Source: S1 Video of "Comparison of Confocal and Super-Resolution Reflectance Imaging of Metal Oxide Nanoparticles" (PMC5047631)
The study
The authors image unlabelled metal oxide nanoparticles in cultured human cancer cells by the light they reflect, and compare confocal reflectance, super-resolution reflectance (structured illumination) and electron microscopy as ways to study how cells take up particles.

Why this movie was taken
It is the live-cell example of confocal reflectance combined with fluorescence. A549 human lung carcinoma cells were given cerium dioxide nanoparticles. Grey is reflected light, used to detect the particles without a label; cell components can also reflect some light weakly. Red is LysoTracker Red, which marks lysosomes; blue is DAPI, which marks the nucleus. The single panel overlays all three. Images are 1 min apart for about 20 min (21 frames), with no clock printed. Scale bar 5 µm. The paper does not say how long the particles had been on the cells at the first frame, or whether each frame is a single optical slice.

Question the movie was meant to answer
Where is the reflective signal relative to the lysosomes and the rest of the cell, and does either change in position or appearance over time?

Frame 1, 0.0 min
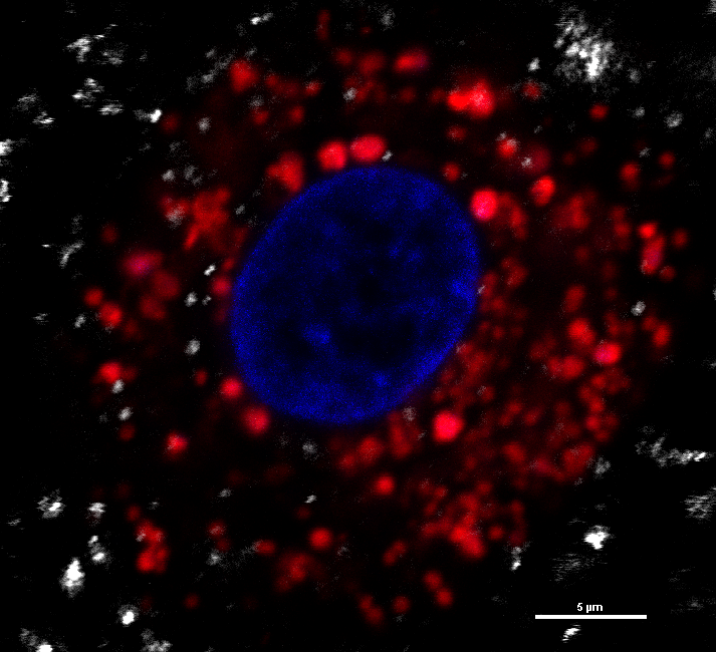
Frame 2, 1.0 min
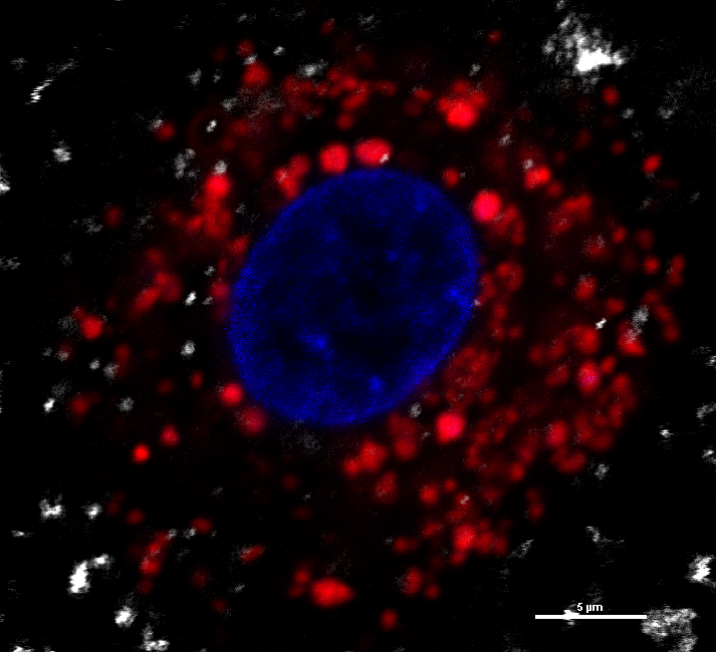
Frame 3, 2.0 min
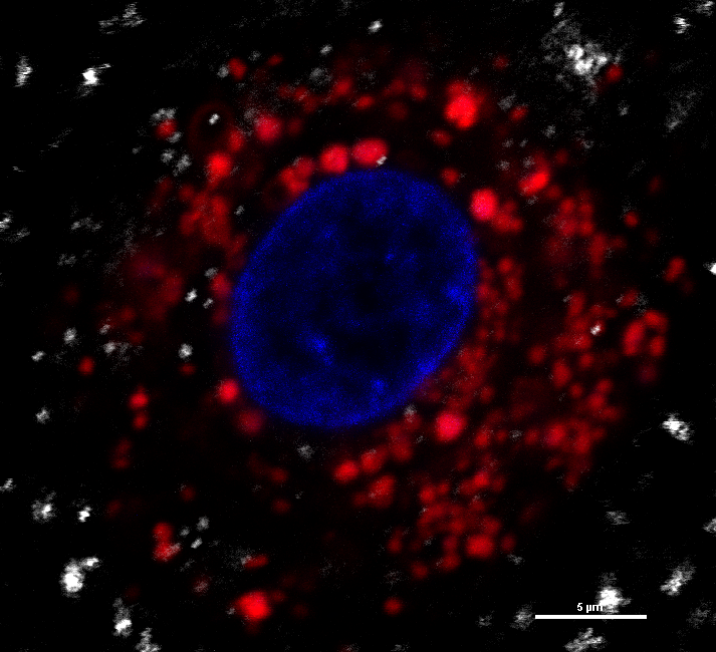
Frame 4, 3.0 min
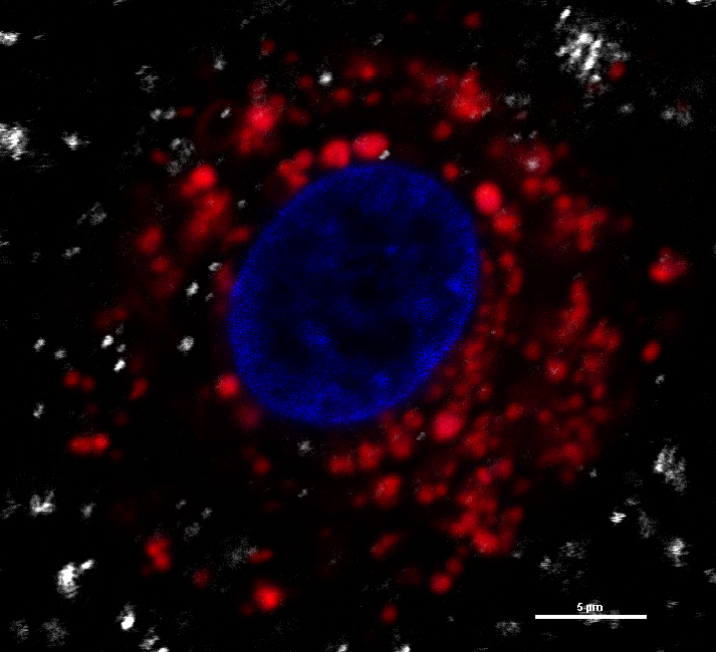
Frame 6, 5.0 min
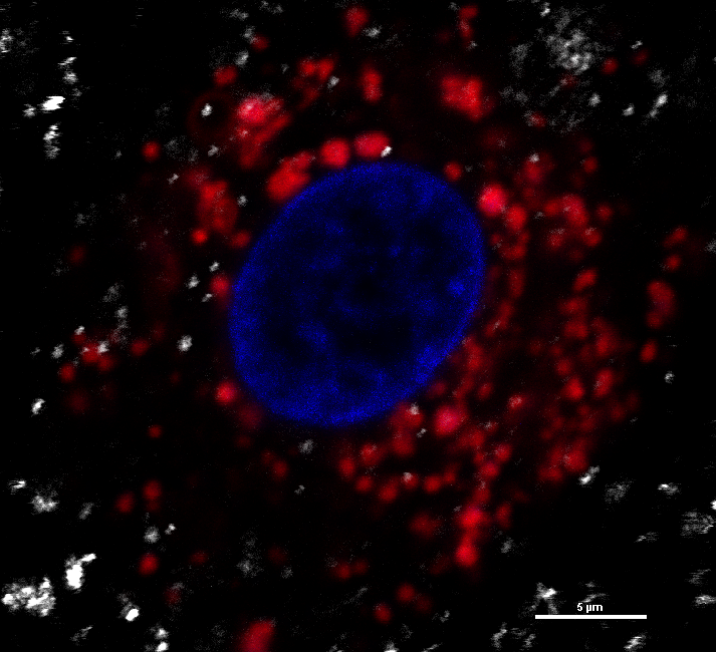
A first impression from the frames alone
Some large lysosomes look crimson to magenta, suggesting signal in the DAPI channel as well. Seen: several large bodies beside the nucleus, and occasional large peripheral ones (for example at 0-1 and 7-9 min), have a pink or magenta tint, whereas most small peripheral lysosomes are pure LysoTracker signal. In the anchored bodies the tint looks more obvious as LysoTracker fades. The notes do not address this. Known: basic dyes can be trapped in acidic organelles, old lysosomes can be autofluorescent, autolysosomes can hold DNA, and LysoTracker Red can photoconvert. Inference: the anchored and mobile lysosomes may differ in content or age, not only in mobility. Overlap with weak reflectance, detector saturation, crosstalk or colour compression could also make pink.

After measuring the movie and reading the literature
A few lysosomes show extra nuclear-channel signal
In one cell, about one in twenty of the acidic bodies measured carried more blue (nuclear-dye channel) signal than their red dye predicts, and this is not reflected light, but no control shows what causes it and slightly blurred focus may explain part of it.

This is one cell with no single-stain control, so the chemistry of the blue signal cannot be tested. What can be tested is whether it is there. Reflected light is drawn equally in all three colours, and subtracting green leaves 0.1-0.2 grey levels on particles but 56-75 in the nucleus. Outside the nucleus the remaining blue lies on the red bodies, with correlation 0.55-0.70 that vanishes when one channel is displaced. Visible particles and colour compression do not explain it.

The excess is confined to a minority. At the first frame 6 of 150 non-saturated bodies have more than twice the blue predicted from their red, and 142 of 2,646 body-frames over the movie, which are repeated views. In 118 of 236 strongly blue body-frames another body at least as red has less than a third of the blue; in the other half no such counterexample exists. Red explains 42-50% of the variation. Leakage is therefore not enough, though some may be present. A body's ratio tends to persist to the next frame (0.65 in 403 pairs).

Two results weaken a biological reading. Bluer bodies are slightly blurrier in red in 20 of 21 frames, as expected if the two colours focus at different depths. And although tagged bodies are commoner at the nuclear rim (48 of 443 against 94 of 2,203), the static rim bodies are counted many times and lie in nuclear haze; at the first frame it is 1 of 20 against 5 of 130. Mobile peripheral bodies are blue too, including one gone from its place a minute later. A difference between anchored and mobile lysosomes is neither shown nor fully excluded.

Over time, blue falls with red in four of six usable rim sites, holds in one and rises in one. Across the cytoplasm, blue at a fixed red level rises from 2.3 to 6.3, and nuclear blue rises later. DAPI trapping, autofluorescence, dye conversion and focus drift are all possible; the first two together are my best guess for the source (about 55%).

The source paper uses the cell for particle-lysosome colocalisation. The passages read do not discuss this signal. S4 Fig shows the pink western body at 1 min, but rim bodies look red at 19 min under different display scaling. S1 Box and S7 Fig add nothing. The nearest opened papers describe dye photoconversion and another dye in lysosomes. The caution that remains is that the DAPI channel in this movie is not purely nuclear.

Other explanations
(a) LysoTracker leakage as the whole cause, about 5%. For: strong dependence on red; half of strongly blue body-frames (118 of 236) have no counterexample. Against: the other 118 do, and blue at fixed red rises 2.8x.
(b) Reflectance, visible-particle luminescence, saturation or colour compression as whole cause, about 3%. Against: particles 0.1-0.2, tagged bodies are non-saturated with green only 0.3-1.4.
(c) Focus or colour offset, or motion between channel scans, as a substantial source of the heterogeneity, about 40%. For: negative blue-sharpness relation in 20 of 21 frames, western body red width 8.9 and blue 6.8 px, E centres 4 px apart. Against: the relation is weak, ratios persist between frames, and it needs some blue source.
(d) LysoTracker photoconversion as main time-trend cause, about 15%. For: early rise at fixed red while nuclear blue is flat. Against: blue bodies are there in frame 1, four rim sites lose both colours, and the known product is green (title cited).
(e) DNA in autolysosomes, about 3%: no test available.
(f) Nuclear haze: rejected for peripheral bodies (86-133 px away), but not for all of the near-nucleus enrichment or persistence.

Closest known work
Nearest opened: PMC11543600, dyes photoblue under confocal light; it cites Freundt et al. 2007 'Photoconversion of Lysotracker Red to a green fluorescent molecule' (not opened). Same: light can make a shorter-wavelength false signal. Different: other dyes, no DAPI channel in lysosomes.
PMC4344609 (opened): LysoGlow84, brightest at pH 4-6, colocalises with LysoTracker Red in cells. Same: a second small dye in the same organelles; different: a purpose-made dye, not DAPI.
Not opened beyond abstract: PMC6756094 (palbociclib trapped in acidic vesicles), PMC10740933 (lipofuscin autofluorescence), PMC9618187 (pitfalls in nanoparticle-lysosome colocalisation).
Left as new: only a count in one cell of bodies with DAPI-channel excess unexplained by LysoTracker brightness; the searches found no such measurement in live A549.

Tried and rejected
Rejected as whole causes: reflectance, compression and saturation, fixed monotonic leakage, and misregistration (best shift 1 px). Not rejected: focus offset. A clean anchored-versus-mobile split was not shown; rim enrichment of 10.8% against 4.3% remains but is confounded. Failed or unused: SW follow jumped to W1; fits for N1 and NW8 failed; first ratio map over-masked. My first statement that nearness adds nothing was too strong and is withdrawn.

